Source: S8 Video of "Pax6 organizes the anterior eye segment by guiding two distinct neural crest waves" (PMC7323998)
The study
The authors use live imaging of zebrafish embryos to follow neural crest cells that contribute to the front of the eye, and test what the duplicated genes pax6a and pax6b do there, using mutants and CRISPR/Cas9.

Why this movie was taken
To compare the cornea in living embryos with different amounts of working Pax6. All carry Tg(corneaEndo:GFP), a line that expresses GFP (green) in the corneal endothelium, the cell layer lining the inner surface of the cornea; the paper also reports GFP in annular ligament cells around it at 5 days. Left: wild type (WT). Middle: homozygous pax6b-/- mutant. Right: pax6b-/- embryo injected with pax6a guide RNAs and Cas9 to disrupt pax6a as well. Each panel is a maximum projection of a tangential view of the eye. One image every 10 min; the printed clock runs from 72.00 to 88.93 hours post-fertilisation (hpf). Scale bar 50 µm.

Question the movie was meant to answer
Does the number and arrangement of GFP-positive cells over the eye, and how they change with time, differ between the three genotypes?

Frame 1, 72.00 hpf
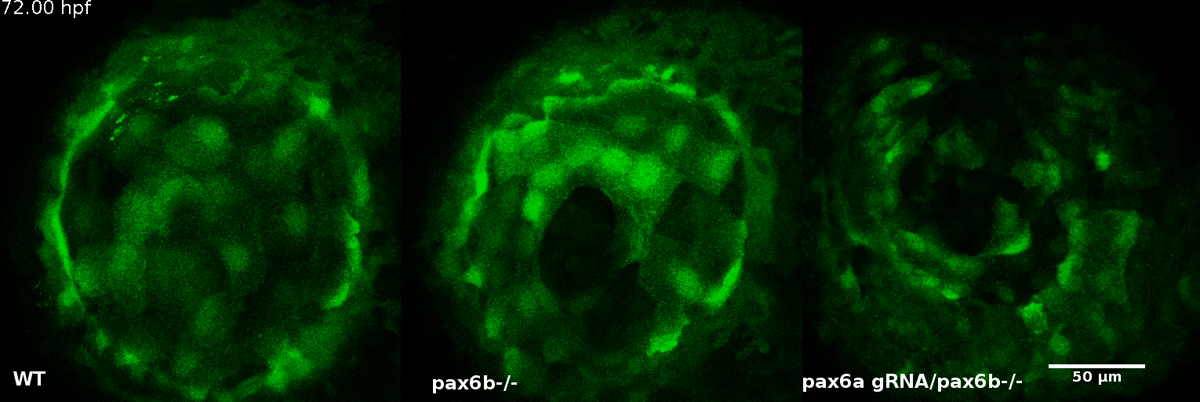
The corneal endothelium is a thin, flat cell layer lining the inside of the cornea. In mature eyes it pumps ions, and water follows, keeping the cornea clear. It forms as periocular mesenchyme, largely neural crest, moves in from the eye margin and spreads between lens and overlying ectoderm. Pax6 is a transcription factor known to act in lens and surface ectoderm, so losing it could disturb these cells indirectly, through missing cues, as well as directly. The three embryos step down the Pax6 dose, and the guide-injected one is probably mosaic.

At 72 hpf the wild-type endothelium already covers most of the front of the eye: broad GFP-positive cells, each with a brighter cell body, lie inside a brighter rim that is probably peripheral cells seen edge-on, perhaps including future annular ligament. One small dark patch near the margin lacks GFP, and a zone at the centre, under a bright arc, is dim but not empty. The pax6b-/- layer has a similar rim but is incomplete, with a sharp-edged oval gap about 40 by 55 µm near the centre, bordered above by bright cells, and another dark area beside it. With pax6a also targeted, no coherent sheet is present; scattered, often elongated cells form a broken ring around a mostly empty centre. The gaps may lack cells or hold cells not expressing GFP, and one frame cannot separate delay from lasting failure.

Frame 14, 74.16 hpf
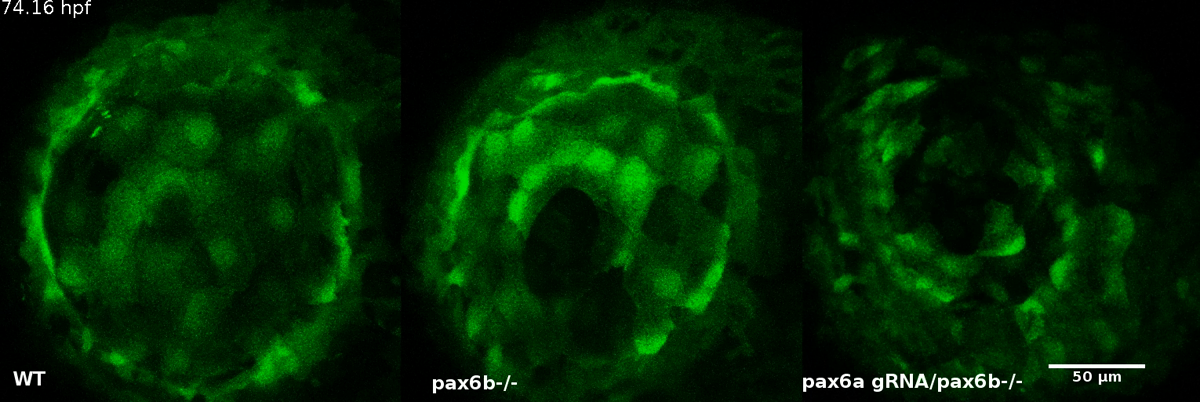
In wild type, the endothelium behaves as a settled layer: over these two hours its broad cells keep the same neighbours, and the small displacement carries sheet and rim together, so it is drift or eye growth rather than migration. Most of the front of the eye was covered before filming began; the dark patch near the margin stays open and the dim centre dims slightly further.

The pax6b-/- cells are not closing their gap. The oval opening is still about 40 by 55 µm, and the bright cells along its upper edge keep their arc and do not extend across it. This argues against rapid repair, though slow closure remains possible. The neighbouring dark area is faintly lit and has straight, angular borders, so it is probably at least partly a dim cell rather than a second hole.

In the guide-injected embryo, ring cells change outline more: the large outer patch, probably several cells, becomes narrower and rounder-ended, while the faint central cells fade or shift. The cells are therefore still active, perhaps poorly anchored to one another, but they gain no lasting ground in the centre.

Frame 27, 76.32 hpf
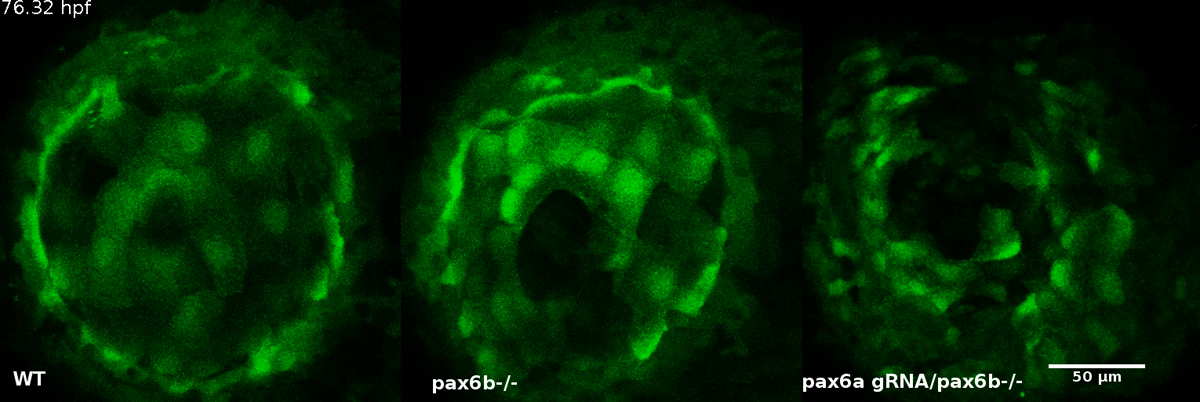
The wild-type endothelium stays a settled cover: its broad cells keep their neighbours and show no directed migration. It is not perfectly uniform. The small dark patch near the margin remains GFP-negative, and the zone under the central bright arc dims to roughly half of its starting level, still above background, so it is probably covered by a thin part of a cell rather than open.

In pax6b-/-, the main opening persists at roughly 40 by 55 µm, and its bright bordering cells stay packed in the same arc instead of flattening across it. The layer is not completely static, though. A dim fringe of GFP signal, about 10 µm wide, separates the bright cell bodies from the dark core, slightly wider than at the start, and is clearest beside the arc and the neighbouring bright cell. It is probably the thin edges of those cells; a slight change in tilt or depth could look similar. Either way, there is no measurable closure.

The guide-injected cells again change shape more, with the upper ring looking streakier and the large outer patch resolving into rounded lobes. They still form no sheet, and the centre remains largely uncovered.

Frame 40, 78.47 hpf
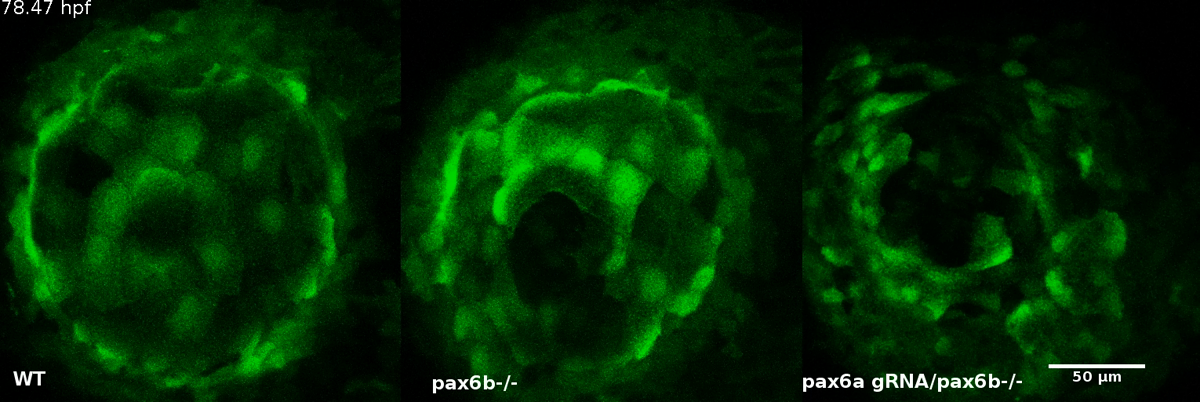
The pax6b-/- cells are remodelling the edge of their opening rather than closing it. Along its upper border, the separate rounded GFP-positive cells gradually become a nearly continuous, curved band, and the outermost cell lengthens along the margin until it meets its neighbour. This could reflect tension along a free edge, as in epithelial wound margins, or cells crowding and overlapping; a small tilt of the eye could exaggerate it. Inside the band, the dim fringe widens from about 10 to 14 µm, with small lobes reaching inward beside the triangular bright cell, so thin cell edges probably extend there. The dark core nevertheless stays about 40 by 55 µm: the fringe brings no net closure.

The wild-type endothelium keeps its cell pattern. The dark patch near its margin becomes darker and more sharply bounded, and the bright arc over the dim centre strengthens.

Guide-injected ring cells still shift and change outline, but the bright cell bordering the centre holds its position and no sheet forms.

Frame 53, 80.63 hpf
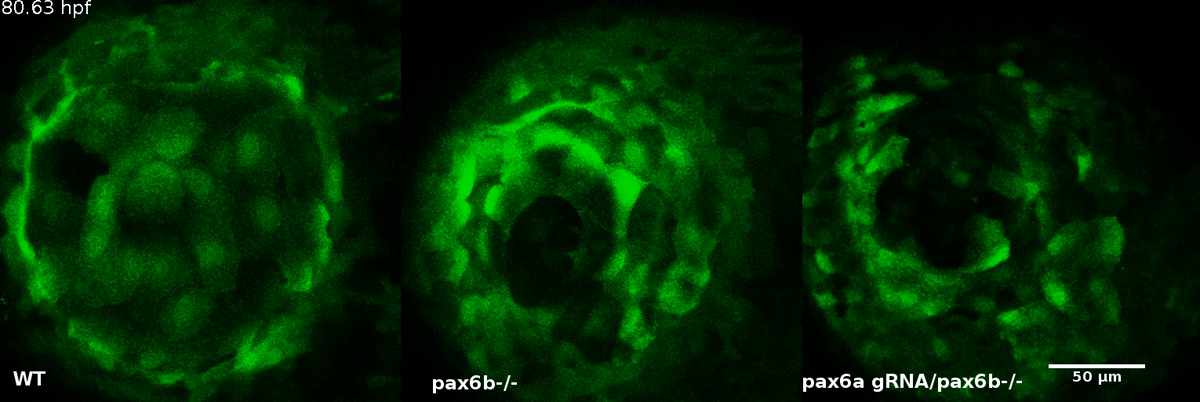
The bright cell bodies of the pax6b-/- layer now draw back from the opening instead of spreading into it, while the peripheral rim moves toward the centre, so cells between them become crowded and uneven. Most of this happens in the last 40 minutes or so. The dark core keeps its size, about 40 by 55 µm, but the dim fringe around it widens from about 14 to 24 µm as the bright border recedes. This leaves a thin apron over the lens rather than closure. A dark, angular space also opens beside the triangular bright cell. Contraction of a poorly anchored sheet could explain both the crowding and the new break. Because the whole layer shifts together, however, tilt, sinking or flattening of the eye is an equally good explanation.

The wild-type layer also changes: its central arc resolves into a rounded patch flanked by two bands, and the patch brightens part of the zone that had been dim. Probably a cell body moves or spreads over the lens apex, or overlapping cells separate. The dark patch near the margin persists with a clearer edge.

The guide-injected cells still form a loose ring, with small outline changes and no advance into the centre.

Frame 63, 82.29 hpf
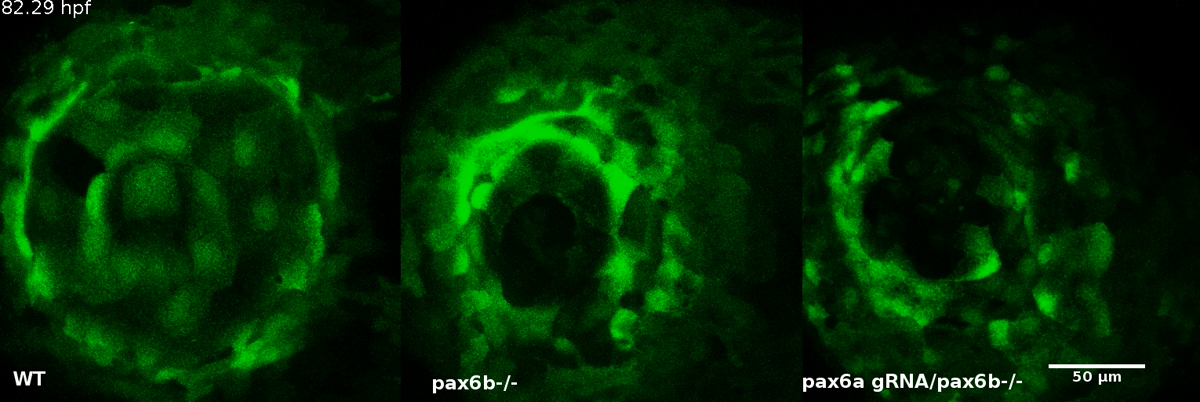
The pax6b-/- cells are gathering into a thick collar around the opening rather than covering it. Over this interval the cells bordering the dim fringe and the outer peripheral band steadily approach each other, narrowing the darker strip between them until they nearly fuse into one bright arc. Dark spaces open or deepen between the cells outside the arc, beside and below the triangular cell. Crowding next to new breaks favours cells pulling together under tension with weak attachment to their neighbours, although piling-up in the projection would also brighten the arc, and the imaged depth seems to increase at about 81 hpf. The dark core stays near 40 by 55 µm, while the space inside the bright border lengthens to about 65 by 80 µm; the dim fringe fills the difference and achieves no closure.

In wild type, a dark ring now outlines the rounded central patch, as if the layer bends more steeply over the lens; the dark marginal patch keeps its size. The guide-injected ring cells become more streamlined around an uncovered centre. Since all three embryos show more curved contours, some reshaping may reflect the eye's changing curvature or mounting rather than genotype.

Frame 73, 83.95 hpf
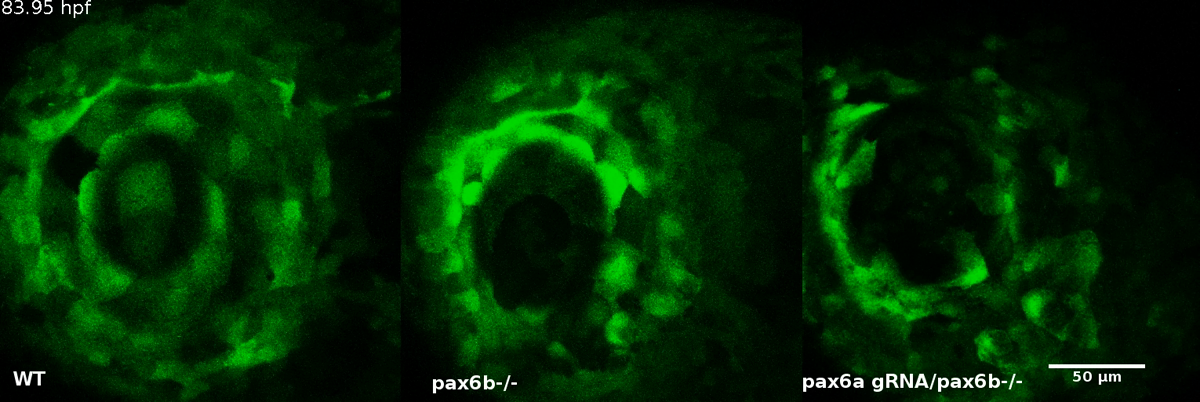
The guide-injected cells bordering the empty centre extend thin, ragged-edged sheets into it, so they can spread, but those sheets do not advance. The cell at the lower margin keeps its faint fan, which dims while its long tapered tail shortens and its body becomes more compact. The cell on the opposite side holds its pointed edge in place. This fits cells that probably lack persistent guidance or a suitable surface, rather than inactive cells. In the last half hour the whole eye begins to shift, so the latest shape changes are less certain.

In pax6b-/-, neither the dark core nor the bright-bordered space changes much. The border below the triangular cell weakens, leaving a break in the collar, while a darker strip reappears between arc and outer band. Their near-fusion was therefore partly reversible, which argues against steady contraction.

In wild type, the dark ring widens gradually as the cells beside it move a few micrometres outward. After 83.6 hpf, within about 30 minutes, it becomes a complete dark oval, parts of the rim fold inward, and the dark marginal patch shrinks by about a third. Such a sudden, layer-wide change is probably altered eye shape, tilt or focus over the lens, not cell loss.

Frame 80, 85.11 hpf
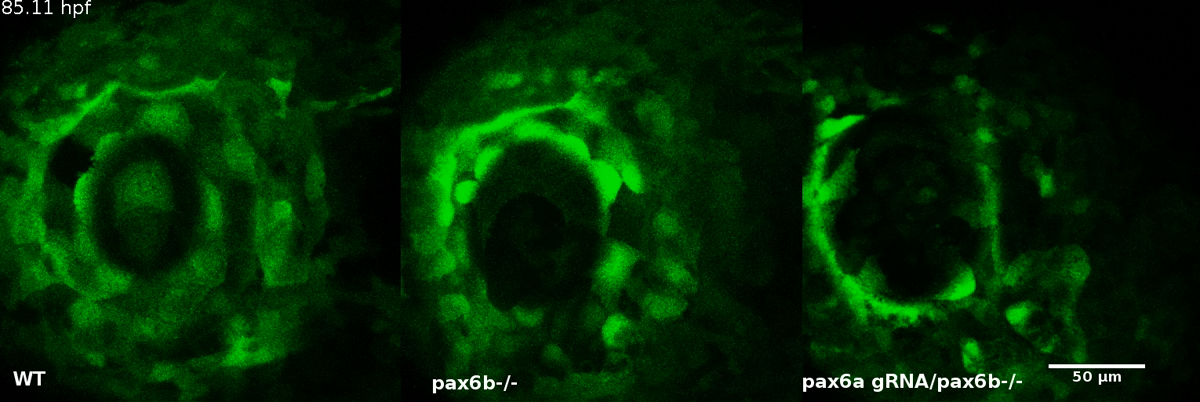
The guide-injected eye as a whole moves, and its ring cells change appearance with it: separated cells shift together by about 10 µm, mostly between 83.8 and 84.3 hpf, and part of the ring reaches the edge of the field. Over the same minutes and shortly afterwards, the ragged mesh at the lower margin condenses into a narrow band, and spotty signal on the side nearer the outer cell group joins into a thin line. Cells may be aligning around the lens, but a tilted or steeper eye surface showing them edge-on is the simpler explanation. Several cells still reach short fans inward, but none advances, and the lower bright cell's fan fades further as its body rounds. In the outer group a round dark space opens beside a bright cell body.

The pax6b-/- opening keeps its size, and the dim fringe still surrounds a darker core. The inner arc and outer band separate further and a rounded cell at the arc's end stands out, so the collar is not fusing steadily.

In wild type, the dark oval persists, yet the central patch shows a border, probably between two cells. The centre therefore remains covered, which supports altered depth or curvature over cell loss.

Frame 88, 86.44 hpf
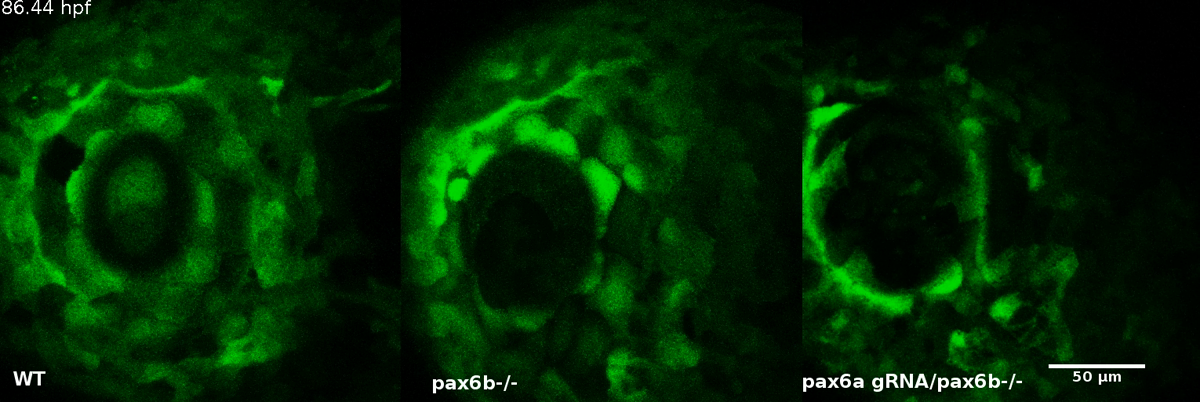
The pax6b-/- cells are repairing the break in their collar by stretching along the edge of the opening, not across it. The triangular cell draws out a thin tail along the margin. From about 85.8 hpf, a slim GFP-positive crescent emerges beside the blocky cell and lengthens toward that tail, leaving a narrow gap between their tips. The blocky cell dims by about a third by 85.6 hpf while its surroundings shift, so depth may have changed too. The border becomes a smoother oval, as expected if edge cells adhere to, or are pulled along, the lens margin, though changing curvature could contribute. The bright border encloses roughly 70 by 85 µm. Inside it, the faint granular zone still ends at a sharper, darker core, so it is probably very thin cell material rather than background alone.

The guide-injected ring cells still leave the centre uncovered, and part of the ring has now left the field. The outer cell group becomes lacier, with several dark spaces, perhaps from thinning, vacuoles or damage. The wild-type layer is stable, its central GFP-positive patch persisting within the dark oval.

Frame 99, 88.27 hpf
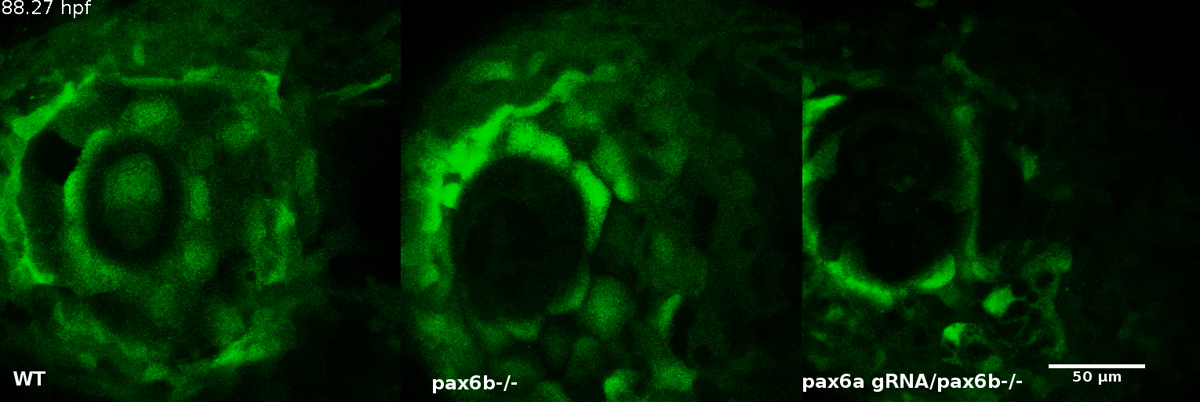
The pax6b-/- cells keep consolidating the collar around their opening without covering it. The triangular cell lengthens into a curved strip along the margin, and the upper arc and outer band merge again on one side. A small gap still separates its tail from the slim crescent, so the repair is incomplete, and the bright border still encloses roughly 70 by 85 µm. Edge cells are probably spreading or being pulled along the lens margin.

The guide-injected cells do much the same with fewer cells: the lower band and the bright cell beside it become joined by a faint link, while the ragged inward fans hold their position. The drop in brightness is confined to the last image, about a fifth across the whole embryo at once, so it comes from imaging, not GFP loss. The dark spaces in the outer group become more distinct.

Wild-type cells still cover the centre. The folded rim begins to move back outward and the dark marginal patch enlarges again, so the zone between centre and rim looks darker and smoother. This partial reversal makes altered eye shape or tilt likelier than cell loss.

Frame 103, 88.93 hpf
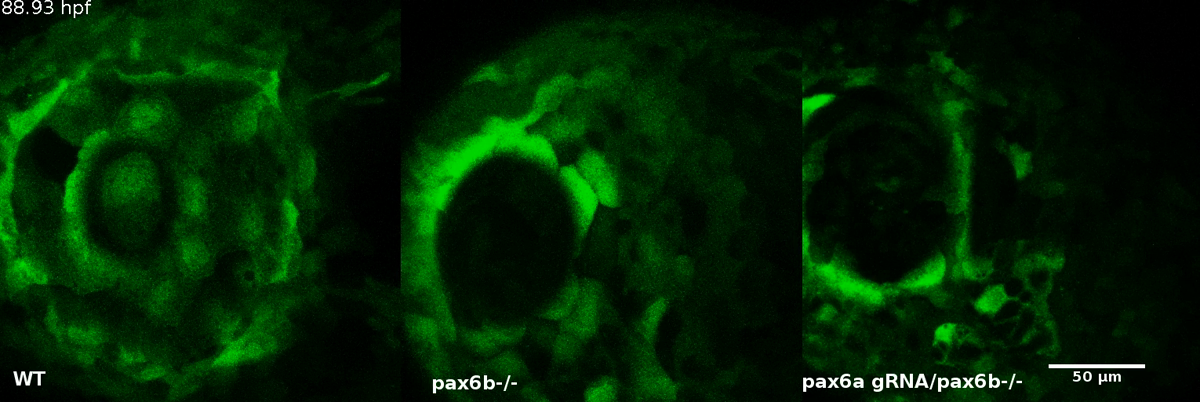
The pax6b-/- eye shifts abruptly, by about 5 µm in 20 minutes, and its collar looks different afterwards. The upper arc and outer band appear merged into one thick crescent and the small dark notch between cells beside it nearly disappears. The tail of the triangular cell thins, the slim crescent facing it dims, and the gap between their tips widens slightly. Because the whole embryo also dims by about a tenth, overlap and depth explain this at least as well as cells pressing together on one side and losing their bridge on the other. The opening stays about 70 µm wide, with a trace of the dim fringe around the darker core.

The guide-injected cells form a continuous strand along one side of the centre, but still leave it largely uncovered. In wild type the central patch persists, as does the dark patch near the margin, and the rim continues to move outward toward its earlier outline, so much of its folding was reversible.

Across nearly 17 hours, neither Pax6-deficient layer closes, which argues against a brief delay. In other work, 7-day pax6b mutants lack a well-formed endothelial monolayer (PMC4334901), consistent with lasting failure. One embryo per genotype cannot show variability, and GFP-negative cells may occupy the gaps.

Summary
The corneal endothelium is a thin cell layer, built largely by neural crest-derived cells, that must spread across the front of the eye and hold together over the lens. In wild type, GFP-positive cells already cover most of this surface at 72.00 hpf and mostly keep their neighbours. A dark patch near the margin is present from the start. A rounded patch brightens over the dim centre by 80.63 hpf, a dark ring outlines it by 82.29 hpf, and a dark oval surrounds it by 83.95 hpf.

The pax6b-/- layer starts with a rim, many cells and a central opening already bordered by bright cells, which form a nearly continuous arc by 78.47 hpf and a thick collar by 82.29 hpf. The dark core stays about 40 by 55 µm through 82.29 hpf. The bright border recedes from it, enclosing about 70 by 85 µm by 85.11 hpf.

In the guide-injected embryo, a loose ring of cells changes shape and sends short fans inward without covering the centre. Both Pax6-deficient layers therefore keep changing at their edges but do not close, perhaps for want of guidance, adhesion or a suitable surface.

Each embryo also undergoes a rapid reshaping or shift: pax6b-/- at about 80–81 hpf, wild type and guide-injected at about 83.6–84.5 hpf. The wild-type rim partly recovers by 88.93 hpf. Four vehicle-treated embryos with the same reporter in S10 Video keep a round rim to 87.9 hpf, so this is probably eye shape, tilt or mounting rather than normal cell migration.

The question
Partly answered. Arrangement clearly differs: wild type has a nearly continuous layer, pax6b-/- a layer with a central opening, and the guide-injected embryo a sparse, broken ring (72.00 hpf). GFP-positive cells look fewest in the guide-injected embryo, but overlap and unclear borders prevent reliable counts, and part of its ring leaves the field after about 84.5 hpf. The difference lasts: frames at 78.47, 82.29, 86.44 and 88.93 hpf show wild-type central coverage and neither other centre filling. Changes over time are less secure, because reshaping, drift and changes in imaged depth affect the later frames. One embryo per genotype, unknown pax6a editing and filming that starts after most wild-type coverage leave variability, arrival and mechanism unresolved.

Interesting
1. The bright pax6b-/- cell bodies draw back from a dark core that does not change size (76.32–82.29 hpf). The dim fringe between them widens from about 10 to 24 µm, then fades but remains faintly visible to 88.93 hpf. Thin cell edges may stay attached to the lens while the bodies are pulled or tilted outward. The receding border is clear, its cause is not. A membrane reporter, a lens marker and full-depth stacks would distinguish these, and laser cuts at the collar would test for tension.

2. The wild-type layer has a dark patch near its margin from 72.00 hpf. It becomes sharper to 80.63 hpf, shrinks when the rim folds inward and enlarges again as the rim moves back. It could be a normal gap, a GFP-negative cell or shadowing by pigment. I am fairly sure it persists but unsure of its cause. Nuclear and membrane labels in several unpigmented embryos would test this.

3. The outer cells of the guide-injected embryo become a lacy mesh around dark spaces, starting by about 84.5 hpf and clear from 86.44 to 88.93 hpf. This could mean vacuolation, death or cells wrapping unlabelled neighbours. Similar spaces appear in pax6b-/- as its rim crowds inward (about 80.6 hpf), and wild type has a small ringed hole, so mechanical or imaging stress is possible. Death markers and unimaged siblings of each genotype would help.

